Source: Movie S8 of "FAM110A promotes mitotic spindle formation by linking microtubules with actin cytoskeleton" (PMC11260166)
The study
The authors film living human RPE1 cells (hTERT-immortalized) entering mitosis. They test what the protein FAM110A and the kinase CK1 (Casein Kinase 1) do to actin filaments and microtubules at this stage.

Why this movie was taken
It is the control, without CK1 inhibitor (the matching figure uses DMSO), for a movie of cells given the CK1 inhibitor PF670462. The cell stably expresses sAC-GFP, a shuttling actin chromobody that labels actin and can also enter the nucleus. Microtubules are stained with the live dye SiR-Tubulin. Left: SiRTub, grey. Middle: sAC-GFP, grey. Right: merge, microtubules magenta and actin probe green. Each frame is a single Airyscan confocal slice, in the plane where the nucleus is largest. Frames are 25 s apart; the printed clock (min:s) runs from 00:00 to 07:05. By the methods, filming starts about 1 min before nuclear envelope breakdown; whether this clip does is not stated. Scale bar 10 µm.

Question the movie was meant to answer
In an untreated cell, where and when do the actin and microtubule signals change as mitosis begins, and how do they relate in space and time?

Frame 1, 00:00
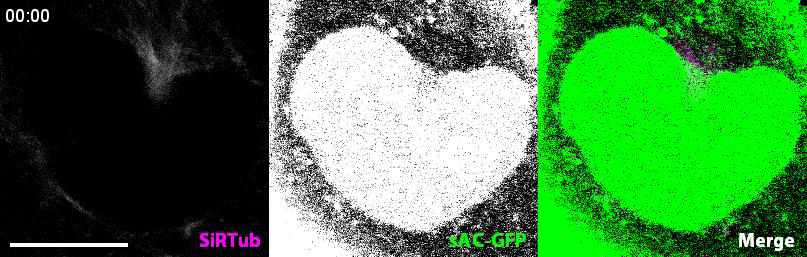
This RPE1 cell still has a sealed nucleus and is probably in late prophase, given how the filming was timed. The sAC-GFP chromobody fills the roughly 20 µm nucleus and drops sharply at its rim, so the nuclear envelope is still keeping nucleoplasm and cytoplasm apart. Because the probe shuttles, this signal mixes free probe with any actin-bound probe and does not show nuclear filaments; the display is also saturated, hiding chromosome condensation and any fine actin structure.

Microtubules are excluded from the nucleus. They converge on a deep cleft that gives it a heart shape, with weaker bundles along the opposite side. The focus is probably a centrosome, whose microtubules, with envelope-bound dynein, are known from other cells to pull on and indent the envelope before it breaks. A second centrosome cannot be identified in this slice.

When CDK1 activity peaks, the pores and lamina come apart, the nuclear probe can escape, and microtubules can reach the chromosomes to build a spindle. Actin also reorganizes at this stage, and FAM110A and CK1 are being tested as links between the two networks. This control will show where and when each signal changes without CK1 inhibition; so far, their main territories remain separate.

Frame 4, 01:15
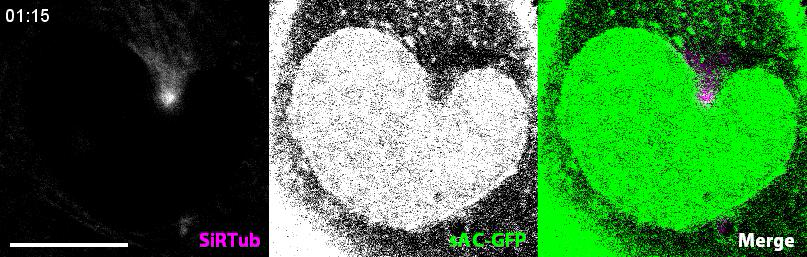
The nucleus still holds its contents, while one centrosome now sits clearly in a cleft of its envelope. SiR-Tubulin has gone from a diffuse wedge to a compact bright focus with microtubules fanning into the cytoplasm, which strengthens the earlier centrosome reading. Most of the brightening falls within the last 25 s, so the centrosome has probably moved into this slice; prophase microtubule nucleation, known to rise in other cells, may add to it.

The cleft has opened progressively around it: nucleoplasmic sAC-GFP that overlapped the microtubule tip has cleared, and the lobe beside it is rounder. Pulling by envelope-bound dynein or pushing by microtubules could do this, but so could a shift in focus, since the tip itself barely advances.

Nuclear sAC-GFP is slightly less saturated, yet its rim stays sharp and the surrounding cytoplasm does not fill, so the envelope has not ruptured. The loss is still too small, in a saturated display, to tell a first slow leak through the pores from bleaching or focus. No actin enrichment is visible at the centrosome.

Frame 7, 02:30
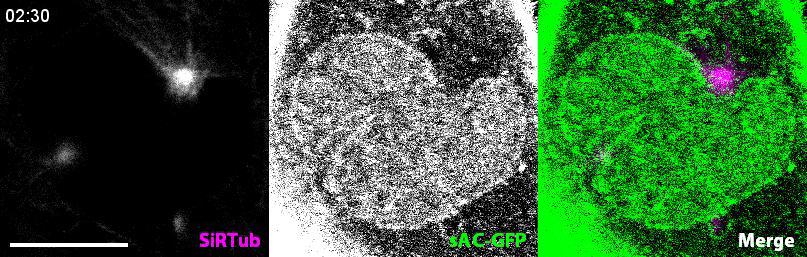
The nucleus is probably becoming leaky: its sAC-GFP falls faster with each frame, while the cytoplasm next to it dims much less, so bleaching alone cannot explain the loss. Release of pore proteins is known to start permeabilization before the envelope is torn (PMC8014196), which fits. By 02:30 the nucleoplasm is still about twice as bright as the cytoplasm by the cleft and the nuclear outline largely persists, so the envelope has not dispersed. The escaped probe does not visibly brighten the cytoplasm, perhaps because it is diluted or bound there.

As the nucleoplasm dims, a thin sAC-GFP rim becomes visible from about 02:05, followed by faint curved lines inside. The rim could be perinuclear actin, newly assembled or just unmasked; the lines could also be envelope folds.

A second tubulin focus, faint within the nuclear profile at 01:40, strengthens by 02:30 with microtubules attached. It is probably the other centrosome, coming from above or below the nucleus into this plane as it moves toward the nuclear edge. The first retreats about 2 µm as its cleft becomes shallower, and its fan becomes a rounder, brighter aster. Together these shifts widen the projected gap between the asters from about 9.5 to 12 µm. No spindle spans the nucleus, and actin is not clearly enriched at the first aster.

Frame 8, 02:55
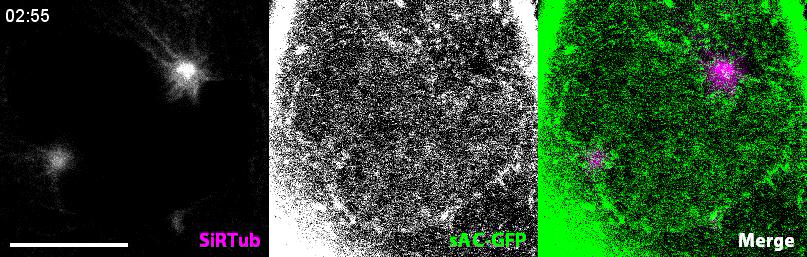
The nuclear envelope has now broken down as a barrier. Over these 25 s, nuclear sAC-GFP falls to about the level of the surrounding cytoplasm, and the continuous outline and cleft disappear. After the slower leak, this is the abrupt step, probably the envelope tearing open so that the remaining free probe mixes out.

Broken, bright sAC-GFP streaks remain along parts of the old border, most clearly at the lower right, where the cytoplasm outside is still darker. They could be actin on envelope remnants; in other human cells, a perinuclear actin network persists there after breakdown. Loss of the nuclear haze may simply have unmasked them.

The first aster now sends short microtubules toward the former nucleus, and the second is brighter, with small sAC-GFP patches beside it. That proximity is suggestive, but one noisy slice cannot show attachment or recruitment. The asters are about 1 µm farther apart, and the space between them still lacks visible spindle microtubules.

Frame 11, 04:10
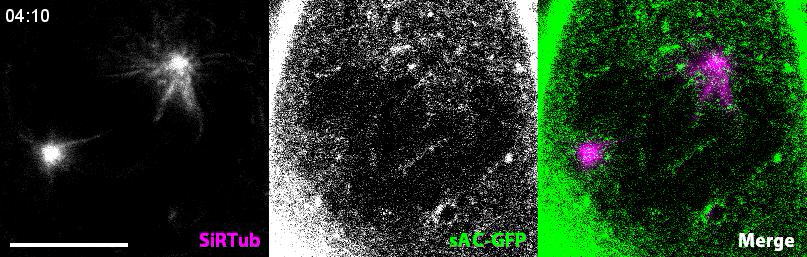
The cell has moved into early prometaphase, and actin-probe lines now cross the former nuclear space before most microtubules reach it. Most remaining sAC-GFP clears by 03:20, so probe was still escaping at 02:55, and a short line appears inside. By 03:45 it is about 6 µm long, where no microtubules are detected; its ends brighten after the haze has gone, so it is more than unmasked, though it may be growing or coming into focus. It shifts about 0.6 µm outward by 04:10, when the faintest trace of tubulin from the second aster's side first lies along it.

The first aster's two prongs meanwhile lengthen from about 2.5 to 5-6 µm, the left one beginning to follow another short sAC-GFP segment beyond its tip. The second aster also sends one clearer thin bundle inward. Actin preceding spindle microtubules on the same tracks, suggesting guidance, is known from mouse fibroblasts with this kind of probe (PMC6520610). Both could instead follow the same gap between unlabelled chromosomes. The asters stay about 13 µm apart, with no full spindle.

The former nuclear space is now darker than the cytoplasm, which simple mixing does not explain; chromosomes probably exclude probe, while cytoplasmic actin retains it. The lower-right border streak breaks into dots, perhaps actin on collapsing envelope remnants.

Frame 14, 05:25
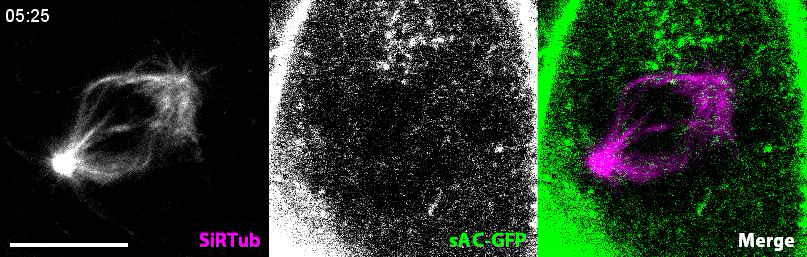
The two asters have joined into a bipolar spindle, still disorganized as expected in early prometaphase, and part of it forms along the earlier actin line. At 04:35 a faint microtubule arc from the second aster runs along the broken sAC-GFP line, within about 0.2 µm of it. By 05:00 tubulin on that track is several times stronger while the line is down to a fragment, and by 05:25 the bundle is there without the line. Actin first, microtubules second on the same path fits a transient guide, though both could follow a chromosome-free corridor; the actin does not persist as a scaffold.

By 05:25 curved bundles from both sides form a nearly continuous cage. The poles draw about 1 µm closer, to roughly 12 µm, so bridging does not involve pole separation here. Overlapping microtubules are probably being crosslinked and bundled, though some arcs may be entering focus. The bundles skirt dark pockets, probably chromosomes, while shorter central fibres may be probing for kinetochores. The first pole becomes broader and dimmer, perhaps tilting out of the slice.

Bright sAC-GFP clusters gather just outside the upper bundle, possibly actin on membranes; contact is unproven. The upper-left cell edge retracts into view behind a strong cortical band, fitting mitotic rounding.

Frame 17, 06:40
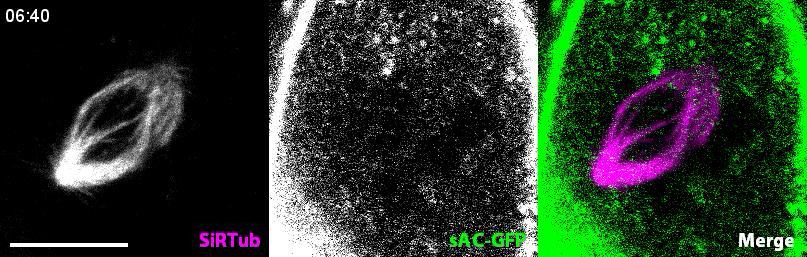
The spindle is consolidating into a compact, fusiform prometaphase structure. Its lower side, a thin and faint link at 05:25, becomes a continuous arc by 05:50 and a dense bundle by 06:15-06:40. The boxy upper arc flattens and the cage narrows from about 8 to 7 µm, while its tip-to-tip length shortens only slightly, to about 13 µm. Crosslinking motors and branching nucleation probably gather and multiply these fibres, though some may be entering the slice. Long, faint astral microtubules at the second pole become harder to see.

A broken central segment gives way to a continuous bundle crossing between two dark pockets by 06:15, which sharpens by 06:40. It could be a bridging fibre or a maturing kinetochore fibre; without chromosome or kinetochore labels, attachment and alignment remain unknown.

sAC-GFP does not rise with the thickening bundles. It is only slightly brighter on them than in the dark pockets, which weak residual actin, probe excluded by chromosomes or slight signal crossover could each give. The lower-right streak fades by 06:15, and the clusters above the spindle become separate puncta, possibly actin on vesicles. Actin's strongest signal is peripheral: the upper-left cortical band moves further inward, by about 0.7 µm, consistent with continued rounding.

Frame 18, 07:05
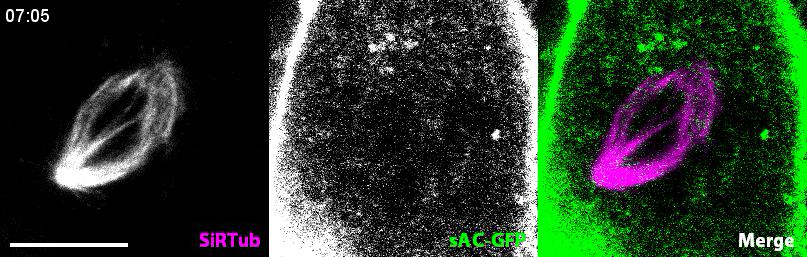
The spindle keeps its bipolar prometaphase form and mostly rearranges internally. Tip-to-tip length stays near 13 µm, suggesting that outward and inward forces are roughly balanced. The upper arc now resolves into two strands around a narrower dark pocket, and the central bundle is brighter near the second pole, thinning and fading toward the first. Bundles may be sorting or capturing kinetochores, but fibres tilting through the slice could look the same, so the central bundle's identity remains open.

sAC-GFP still gives no clear outline of spindle fibres, only a slight excess over the dark pockets. The upper-left cell edge moves inward by about 0.4 µm in these 25 s, while the right band changes less evenly, consistent with continued rounding. A bright punctum between spindle and right cortex, present from 05:00 to 06:15 and lost at 06:40, is back, probably a vesicle or actin patch moving through focus.

In this control cell, then, perinuclear sAC-GFP structures are prominent around envelope breakdown and largely fade as the spindle forms. Inside the former nucleus an actin line appears first, microtubules follow its path from 04:10, and the line is gone by 05:25. That order suggests actin guiding spindle microtubules; physical linkage remains unproven.

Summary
At mitotic entry, an RPE1 cell must dismantle its nuclear envelope and let centrosomal microtubules reach the chromosomes. From 00:00 to 01:15 the nucleus holds its contents: sAC-GFP fills it, microtubules stay outside, and one centrosome sits in a cleft. By 02:30 nuclear sAC-GFP is falling, probably through leaky pores, exposing a thin rim and faint internal lines. The second aster appears and the asters spread from about 9.5 to 13.5 µm apart by 03:20.

By 02:55 the barrier is lost, and the former nuclear space clears by 03:20. An actin-probe line then extends across it, to about 6 µm at 03:45. Microtubules follow: faint along this line at 04:10, clearer at 04:35, a bridging arc by 05:00-05:25, when the line has gone. The cage condenses into a fusiform prometaphase spindle about 13 µm long by 06:40-07:05. Crosslinking motors and branching nucleation probably contribute.

The border structures largely fade by 06:15. Cortical bands remain and move inward, fitting mitotic rounding. Chromosomes are unlabelled, so their capture and alignment are unknown.

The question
The timing is fairly clear. Nuclear sAC-GFP falls before breakdown (02:30-02:55), and perinuclear sAC-GFP structures show from about 02:05. Microtubules brighten at the asters first, invade the nuclear space after breakdown and bridge by 05:25.

In space, the signals are mostly separate, with one telling exception. The internal actin line is there before tubulin is detected on it (03:45); tubulin then appears within about 0.2 µm of it (04:10-04:35) and strengthens as the line fades (05:00-05:25). This order suggests that actin guides some early spindle microtubules, as proposed from earlier work where actin preceded kinetochore fibres in mouse fibroblasts (PMC6520610). Later bundles carry at most a slight sAC-GFP excess.

The line's ends brighten after the nuclear haze is gone, so unmasking is not the whole story, but entry into focus remains possible. Proximity does not prove linkage. This is one cell in one slice, with a saturated actin display.

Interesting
1. The actin line and the later microtubule arc share a path, actin first. I am fairly confident of the order and overlap, less of guidance: both could follow a chromosome-free corridor. Fast volume imaging with a DNA label, and acute actin or Arp2/3 inhibition, would test it.

2. A third tubulin focus lies by the lower nuclear border from the first frames, is brightest at 01:40-02:30 and fades by 04:10. From 03:45 a small sAC-GFP ring surrounds it. It could be a midbody remnant, an actin-coated vesicle holding dye, or microtubules seen end-on. I am fairly confident of the proximity, not of its identity. Z-stacks with centrin and midbody or lysosome markers would test it.

3. The first centrosome retreats about 2 µm and its cleft shallows by 02:30, before the outline disappears. Early leakage may relax dynein-driven tension on the envelope. Confidence is low, because focus could shift. Volume imaging with lamin and centrin markers, with and without dynein inhibition, would test this.

4. The former nuclear space becomes darker in sAC-GFP than the cytoplasm (03:20-04:10). Chromosomes may exclude probe, or cytoplasmic actin may retain it. The darkness is moderately certain, its cause less so. A DNA label, an inert GFP and latrunculin would distinguish these.

